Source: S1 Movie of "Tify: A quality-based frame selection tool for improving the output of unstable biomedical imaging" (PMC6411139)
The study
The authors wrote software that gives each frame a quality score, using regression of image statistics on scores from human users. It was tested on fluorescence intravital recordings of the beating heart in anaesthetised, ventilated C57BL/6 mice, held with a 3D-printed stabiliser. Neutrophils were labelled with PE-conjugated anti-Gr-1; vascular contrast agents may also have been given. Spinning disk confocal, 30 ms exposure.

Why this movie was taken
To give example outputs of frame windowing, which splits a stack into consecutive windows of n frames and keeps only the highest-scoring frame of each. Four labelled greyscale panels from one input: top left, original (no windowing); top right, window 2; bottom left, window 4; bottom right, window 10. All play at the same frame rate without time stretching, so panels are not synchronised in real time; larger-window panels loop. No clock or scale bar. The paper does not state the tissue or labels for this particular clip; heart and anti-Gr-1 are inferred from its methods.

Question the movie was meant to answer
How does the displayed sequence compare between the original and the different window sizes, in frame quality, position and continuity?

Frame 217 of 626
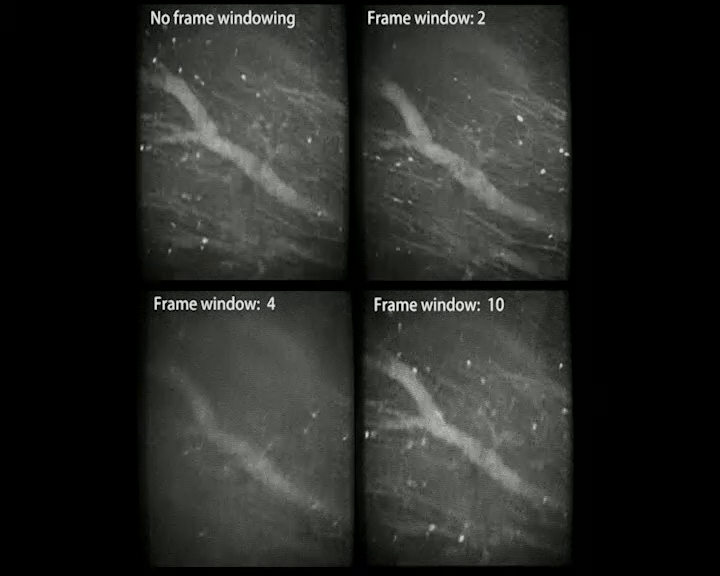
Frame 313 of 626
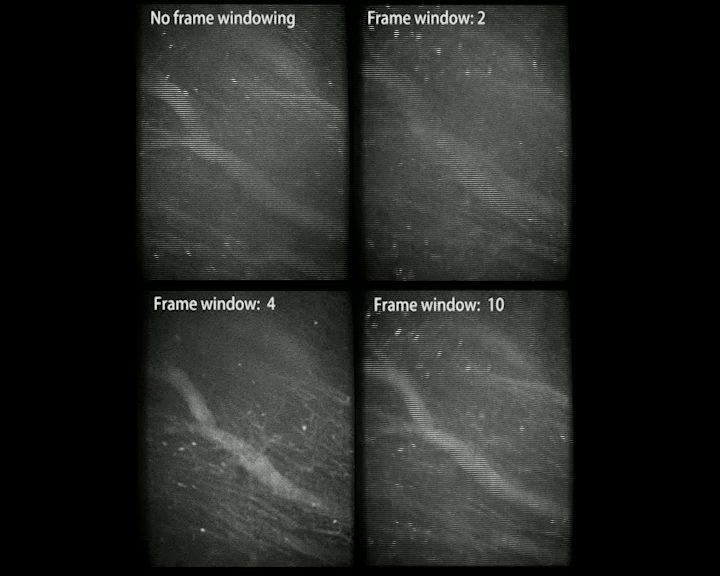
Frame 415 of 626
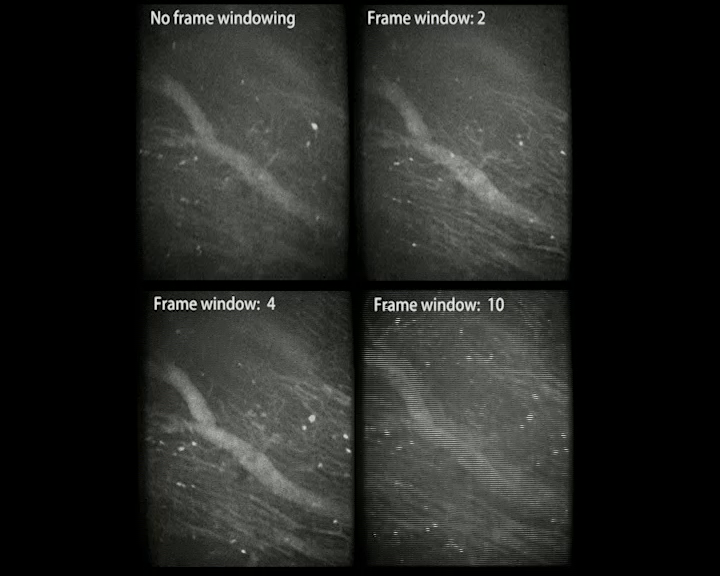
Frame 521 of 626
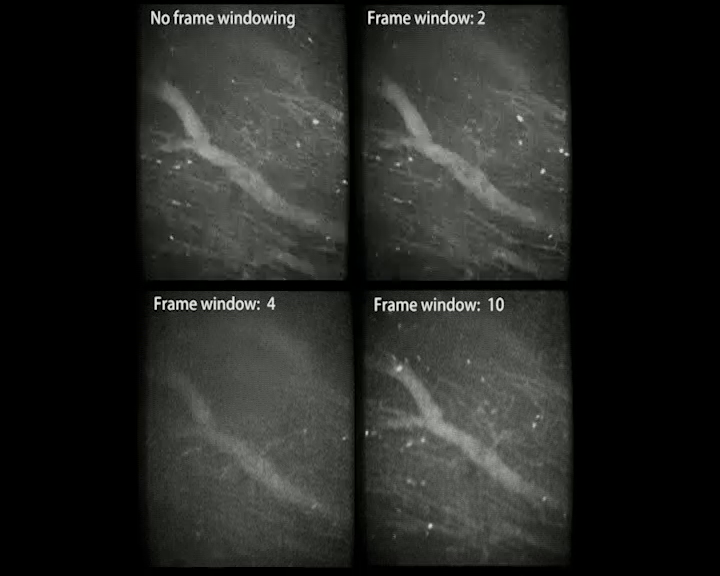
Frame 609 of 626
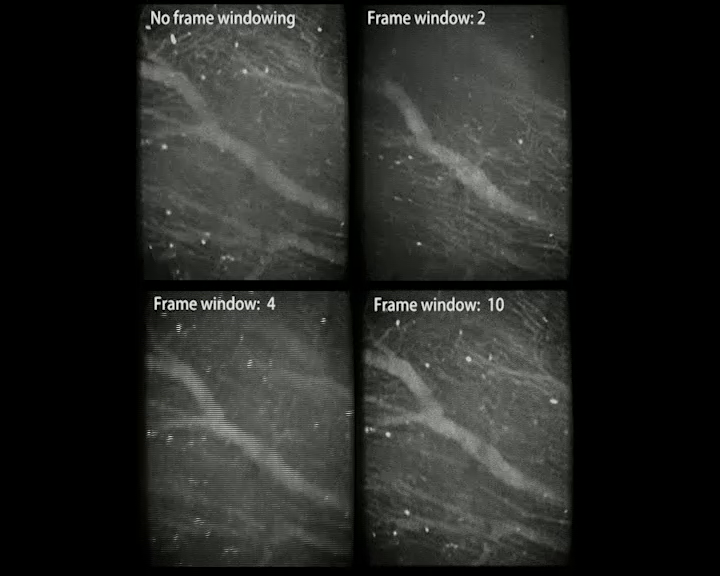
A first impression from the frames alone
An unusually large bright cell or small cluster stops and then restarts in a small vessel, apparently changing shape. The frames show a body clearly larger and brighter than its neighbours. It enters around 371-381, travels past a small fixed cell, holds its place for about 427-481, then moves on and leaves by about 535-561. The fixed neighbour makes whole-wall motion an unlikely cause. It looks compact at 400 and 415, but hooked or elongated in window 4 at 417 and irregular in the original at 470. Neutrophils are known to deform and pause in capillaries narrower than themselves. By inference this could be one deforming neutrophil, two neutrophils in tandem, or a neutrophil-platelet aggregate briefly plugging a vessel. Stop-and-go over less than a second would escape slow or gated recordings. Blur and interlacing limit the shape evidence.

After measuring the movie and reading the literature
Bright heart blood cell pauses at a turn
In one recording of a mouse heart, one bright labelled cell, probably a white blood cell in a small vessel, almost stops in the image for about a second where its path doubles back and then moves on; its most striking apparent shape changes are video and motion artefacts.

What cannot be tested comes first: with one label and one focal plane there is no vessel wall, flow, platelet or true depth signal, and S2 is the same recording. Everything below concerns one cell in one recording.

That cell, probably a Gr-1-labelled leukocyte, moves through the outer part of the field, almost halts and leaves. Because the heart beats and the mouse is ventilated, I compared frames 40 apart, where the panel repeats. Relative to a fixed small cell it moves about 17 pixels between frames 401 and 441, about 2 between 441 and 481, then 17-19 in each of the next two cycles. Registering on tissue instead gives the same pattern, and a second fixed cell stays still by the same measure. Wall motion is therefore an unlikely cause. The halt is roughly 32 source frames, about a second or more if frames are at least 30 ms apart. Of two moving bright cells followed, only this one halted.

The shape change claimed during the halt does not survive. The hook in window 4 at frame 417 is two interleaved video fields, each showing a compact cell; the irregular form near 470 is smear shared by another object. Some elongation appears later, at 531-535, and was not separated from motion smear. The body is large, about 1.8 times median area and flux, but 4-6% of other detections match it, so pair, aggregate and bright single cell remain open.

The cause is inferred. The track reverses direction where it halts. In two cardiac phases the cell dims relative to the fixed neighbour, from about 2.0 to 0.6, and then recovers partly or fully; an edge cell does not dim likewise. This suggests a change of depth around the turn. Two measurements weaken that account: the dimming is deepest at 491-501, as motion restarts, and in another phase brightness never falls, including at 441 and 481. I therefore put a leukocyte rounding a curved vessel, slowing and changing depth, at 55% and a true brief arrest at 35%. Plugging is unsupported because flow was not seen.

The paper's text passages and Figs 1-5 do not discuss the cell. The nearest paper, from the same laboratory, reports adherent and patrolling neutrophils and one stopped by a platelet thrombus in cardiac capillaries; its review describes coronary hairpin loops. Brief stalls missed by slow imaging are known in brain. What is left as new is one short halt with release.

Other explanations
1. True transient arrest at a bend or branch, then release: about 35%. For: about 2 px net motion in 40 frames, with tissue and neighbour registration agreeing; unchanged brightness at 441 and 481. Against: reversal of direction and progressive dimming in two other phases. Nothing shows flow stopped.
2. Tandem pair or neutrophil-platelet aggregate plugging the vessel: about 8%, overlapping the other readings. For: area and flux about 1.8 times the median; flux 2.0-2.6 times the fixed neighbour's in phase 1. Against: no two resolved bodies in the sharp frames viewed; other spots as large or bright. No platelet label.
3. Different cells at different times: about 5%. For: the spot is dim at 491-501, which weakens identity there. Against: positions continue smoothly through 481, 491, 495, 501 and 521.
4. Whole-wall motion or registration error: under 3%. Against: two registrations and a second fixed cell.
5. Deformation during plugging: not supported; hook is interlacing and 469 is smear. Elongation at 531-535 comes after the halt.

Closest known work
Nearest: PMC6803816 (opened in passages), same group, stabiliser and label in beating mouse heart. It reports adherent, free-flowing and slowly 'patrolling' neutrophils in capillaries of sham and injured hearts (Fig 2G), and a circulating neutrophil stopped by a platelet thrombus (Fig 2F). Same: labelled cells stopping or moving slowly in cardiac capillaries. Left as new: only one roughly 1 s in-plane halt at a turn followed by release, which I did not find in the passages read.
PMC6901937 (opened): review; coronary beds contain hairpin loops and T-, Y- and H-junctions, with possible retrograde flow.
PMC9773169 (opened): review; neutrophil stopped mid-flow by a platelet aggregate.
PMC10495839 (opened): brain capillary stalls, mostly under 8 s and missed by slow imaging; the timing point is already made, in cortex.
PMC7010807 (opened): review of leukocytes in the beating heart; nothing closer found in the passages.
PMC7220926, PMC12126238, PMC3603890 (not opened; listings only).

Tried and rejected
First loop test failed because the file ends in black frames; redone with medians. The whole-panel interlace measure in a check also failed, so interlacing was judged by eye and by splitting fields. First S2 match locked onto a wrong panel; redone. Shape change during the halt: rejected by field separation. Size uniqueness: rejected by spot census. Repeat in another cell: the lower-right bright cell moves about 11, 17 and 8 px in successive 40-frame steps 401-441-481-521, uneven but never halted at this matched-phase spacing, so it is not a repeat. My first idea that axial travel explains most of the halt was weakened by a check: dimming is deepest at 491-501, as motion restarts, and absent in phase 1.

